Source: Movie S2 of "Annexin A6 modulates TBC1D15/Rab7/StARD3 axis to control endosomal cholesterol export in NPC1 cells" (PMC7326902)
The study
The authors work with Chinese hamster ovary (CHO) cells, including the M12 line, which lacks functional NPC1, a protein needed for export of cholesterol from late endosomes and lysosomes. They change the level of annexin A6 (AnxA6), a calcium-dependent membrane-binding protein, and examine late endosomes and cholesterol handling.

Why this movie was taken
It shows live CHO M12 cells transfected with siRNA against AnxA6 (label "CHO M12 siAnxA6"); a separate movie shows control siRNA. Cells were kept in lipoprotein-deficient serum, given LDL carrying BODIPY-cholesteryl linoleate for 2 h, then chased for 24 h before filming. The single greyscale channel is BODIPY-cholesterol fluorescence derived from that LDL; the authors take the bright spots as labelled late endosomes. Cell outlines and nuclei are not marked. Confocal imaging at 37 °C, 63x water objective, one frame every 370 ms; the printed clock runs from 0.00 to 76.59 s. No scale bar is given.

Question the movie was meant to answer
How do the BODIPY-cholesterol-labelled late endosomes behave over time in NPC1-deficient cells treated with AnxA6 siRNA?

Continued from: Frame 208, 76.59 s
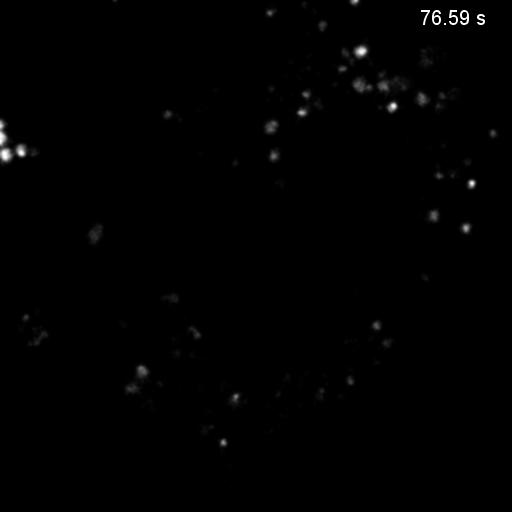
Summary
In these NPC1-deficient CHO M12 cells, BODIPY-cholesterol from LDL remains concentrated in puncta, taken as late endosomes, 24 h after uptake. Late endosomes generally move on microtubules by dynein and kinesin and are held by tethers and membrane contacts; none of these is labelled here. Throughout the 76.59 s, most organelles jiggle or creep, while individual ones make directed runs. One arc organelle makes the longest journey: from about 13 to 28.9 s it travels outward by seven to eight diameters, then reverses and runs inward by about three, several times faster. It halts beside a neighbour, and probably the same organelle then continues inward by three to four diameters by 36.63 s. Neighbours often move oppositely or at different times, which argues against drift or bulk flow. Contacts form and break: the pair at the arc's inner end looks joined by 28.49 s and is separate at 32.19 s. From about 32 to 37 s, one member leaves the small trio and another briefly takes its place. Late movement continues, but no clear fusion is seen.

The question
The labelled late endosomes show intermittent, bidirectional movement: long pauses, short steps, occasional runs of two or more diameters, and reversible contacts. The stretch from 12.21 to 36.63 s shows runs and reversal best; 28.49 to 32.19 s shows apparent docking and release. Comparing 0.00 with 76.59 s, the ring of organelles around the unlabelled area persists, but small groups have changed: the trio has dispersed and the tight cluster has opened.

In the authors' control siRNA movie, most late endosomes sit in a compact chain and keep nearly the same places for over 70 s, with only a few faint ones running. A typical late endosome there shifts about half as far in 10 s as in this movie (compared by position in the frame, with no scale bar in either). This agrees with greater mobility after AnxA6 depletion, but it is one field each, without knockdown levels. In a review by researchers from this field (PMC6923141), which describes this study itself, AnxA6 recruits the Rab7 inactivator TBC1D15, so its loss raises Rab7-GTP and late endosome mobility. The movie reports neither Rab7 activity nor cholesterol export.

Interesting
Mobility is uneven. Several large, dim late endosomes away from the arc hold nearly the same sites, and the longest traveller is small. The link to size is only weak across the field, and the large pair at the arc's inner end moves by several diameters. Cholesterol load, ER contacts or local tracks could matter more. Tracking with microtubule and ER markers, with and without nocodazole, would test it.

One organelle runs out, turns and returns faster, and a faint one below the unlabelled area seems to do likewise by 42.18 s. Both motor types may therefore be present on one cholesterol-loaded organelle. The first reversal is well supported; the motors are a guess. Labelled dynein and kinesin adaptors, with Rab7 manipulated, would test it.

Partners meet and separate within seconds. Such encounters could permit brief content exchange without full fusion. Separation is well supported; exchange is not shown. Two-colour cargo or photoactivation in one late endosome, with HOPS depletion, would test transfer, and comparing many control and siAnxA6 cells would test whether contact duration depends on AnxA6.

